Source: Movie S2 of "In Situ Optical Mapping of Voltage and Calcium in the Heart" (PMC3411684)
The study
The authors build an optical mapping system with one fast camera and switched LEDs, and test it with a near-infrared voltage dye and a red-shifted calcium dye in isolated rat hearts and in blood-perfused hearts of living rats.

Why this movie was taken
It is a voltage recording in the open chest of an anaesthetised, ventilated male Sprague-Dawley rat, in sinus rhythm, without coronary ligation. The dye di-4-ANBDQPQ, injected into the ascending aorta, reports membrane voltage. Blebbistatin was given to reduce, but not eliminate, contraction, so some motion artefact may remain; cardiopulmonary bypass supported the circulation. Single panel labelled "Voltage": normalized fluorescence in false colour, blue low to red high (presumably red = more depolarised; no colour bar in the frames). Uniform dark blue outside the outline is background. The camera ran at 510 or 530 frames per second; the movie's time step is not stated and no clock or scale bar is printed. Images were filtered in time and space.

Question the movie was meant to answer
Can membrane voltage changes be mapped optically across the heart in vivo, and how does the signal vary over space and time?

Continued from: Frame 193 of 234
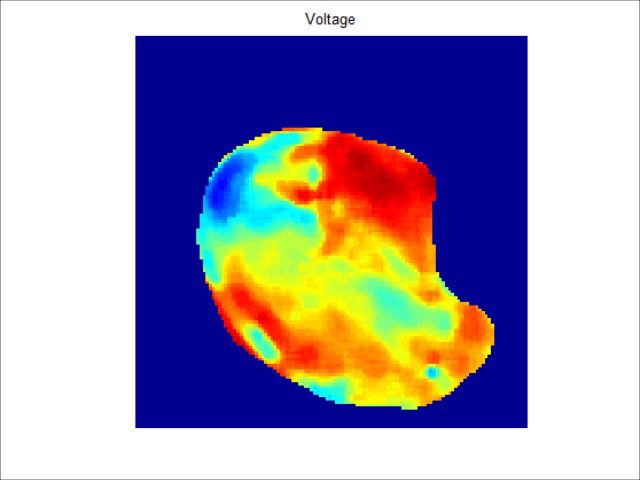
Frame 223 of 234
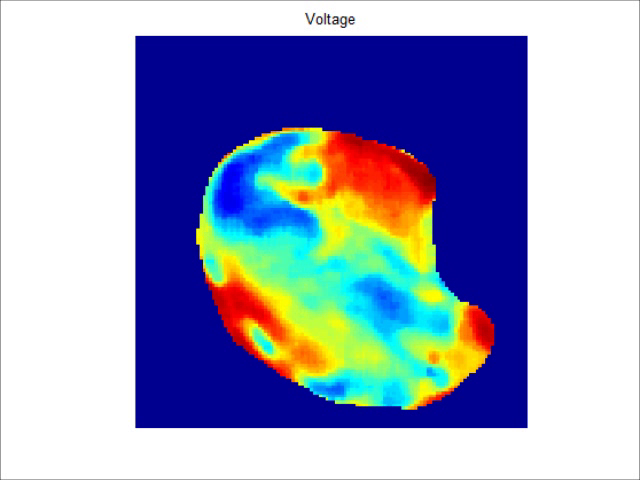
Most of the ventricle is probably moving through late repolarisation toward rest, with potassium efflux, increasingly through inward rectifier channels, pulling myocytes back down. The di-4-ANBDQPQ signal falls steadily through the centre and lower wall. The low region in the upper leading wall wraps further around the inner islands, and the oblique band near the smaller lobe deepens in place. Recovery is incomplete, as much of the middle still reads intermediate.

The opposite upper muscle now eases too, from its notch side and inner border outward, so it is recovering late rather than holding a fixed high offset. Its outermost corner, however, still climbs slightly.

Muscle along the leading margin, the lobe's outer tip and the rim below the lobe all rise while adjacent muscle falls. Well-coupled myocytes should not depolarise in such thin margins against recovering neighbours, so relaxation or filling moving the curved edges is more likely. The part of the margin that is now brightest was low in frame 1, while the brightest part of the frame 1 strip lies at the oval patch that is still relatively low, so the edge signal has not simply returned to its starting pattern.

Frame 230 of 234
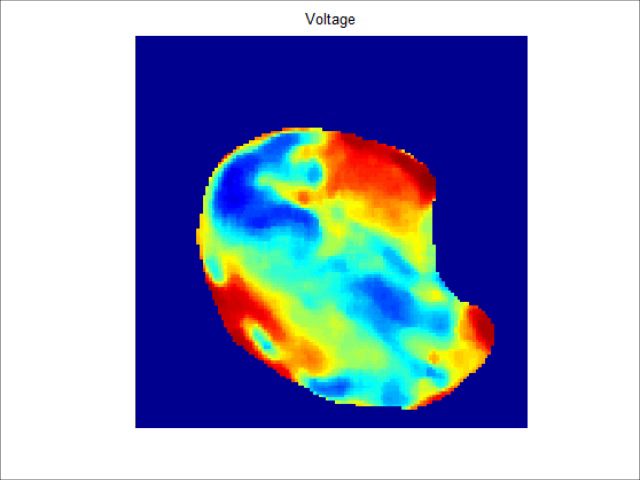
The ventricular muscle is still sliding through late repolarisation, probably as inward-rectifier and other potassium currents draw the myocytes toward rest. The di-4-ANBDQPQ signal falls a little further in the regions already recovering: the low arm below the inner islands deepens, the oblique band near the smaller lobe broadens in place, and the central wall between them drops slightly. No front crosses the surface, so regional recovery remains the better reading.

The opposite upper muscle keeps yielding from its notch side and inner border, but its outer corner, the leading margin and the lobe's tip stay near maximum. Since these were mostly low in frame 1, they have not followed the ventricle back down; motion at the curved margins explains that better than sustained depolarisation.

This is the last distinct picture, and the middle wall still reads above its starting level. If each picture is one camera exposure, the whole record lasts about 75 ms, less than a sinus cycle at ordinary rat heart rates. It therefore captures a ventricle-wide rise and most of a fall in vivo, but not complete recovery, and local timing remains uncertain where motion contributes.

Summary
In sinus rhythm, sodium current depolarises the ventricular myocytes, gap junctions spread excitation, calcium current briefly sustains it and potassium currents restore rest. The di-4-ANBDQPQ signal follows one such rise and most of a fall. It is mostly low at frame 1, makes its first large step at frame 31 and climbs fastest at frames 37–49. The rise is ordered: the upper leading wall passes half-maximum near frame 40, the centre by about frame 55, and the muscle around the smaller lobe near frame 87. The crest follows, from the upper leading patch (frame 55) through the leading mid-wall (frame 85) to muscle near the lobe (frames 115–121). The surface average turns over near frame 121; by frame 133 the leading wall, the centre and the muscle toward the lobe are all falling. From about frame 145 most of the surface falls at a nearly even rate.

At frame 230 the upper leading wall and an oblique band near the lobe are lowest, while the middle is only partly recovered. The opposite upper corner, parts of the leading margin and the lobe's tip remain high. The movie holds each of 39 pictures for six frames; if each is one camera exposure, the record lasts about 75 ms and the half-rise crosses the surface in about 16 ms.

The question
The movie answers largely yes for activation and only partly for recovery. A large optical signal rises over nearly the whole ventricle between frames 31 and 115 and falls over most of it by frame 230, so most of a beat can be mapped in vivo. The half-rise spreads outward from the upper leading wall. Its duration is of the order of activation times from epicardial electrodes in anaesthetised rats (medians 10–13 ms after QRS onset in hearts reperfused after brief occlusion; PMC6941092), so conduction explains the order well. The front is broad, as expected when a near-infrared dye averages through the wall (PMC4400155). Recovery is more regional (frames 127–230), and leading-margin tissue brightens as its neighbours fall, which favours motion. One trace of dye signal cannot separate voltage from movement, so local action potential durations should not be trusted from this movie alone, least of all at the edges.

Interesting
1. Patches that start highest often end lowest. The patch below the upper leading patch, the focus near the lobe and bright parts of the leading strip at frame 1 match low areas at frame 230. This could be baseline drift or wall displacement between beats, or tissue not yet at rest at frame 1. The match is fairly clear, its cause uncertain. Ratiometric imaging, tissue tracking and several consecutive beats would test it.

2. The opposite upper muscle recovers late, across a sharp border near the inner islands. It also depolarises somewhat late, but by much less than the delay in its recovery. A ventricular boundary, coronary vessel, regional potassium current difference or motion might explain it; confidence is low. Microelectrode recordings and registered anatomy on both sides would help.

3. The oblique band near the lobe crests slightly before the lower central wall but then falls much more steeply. Faster local repolarisation could do this, as could relaxation or the band's high starting level. Across the surface, late-rising muscle shows no clear shortening of its signal. Confidence is low; compare pacing sites with contraction fully blocked in an isolated heart.

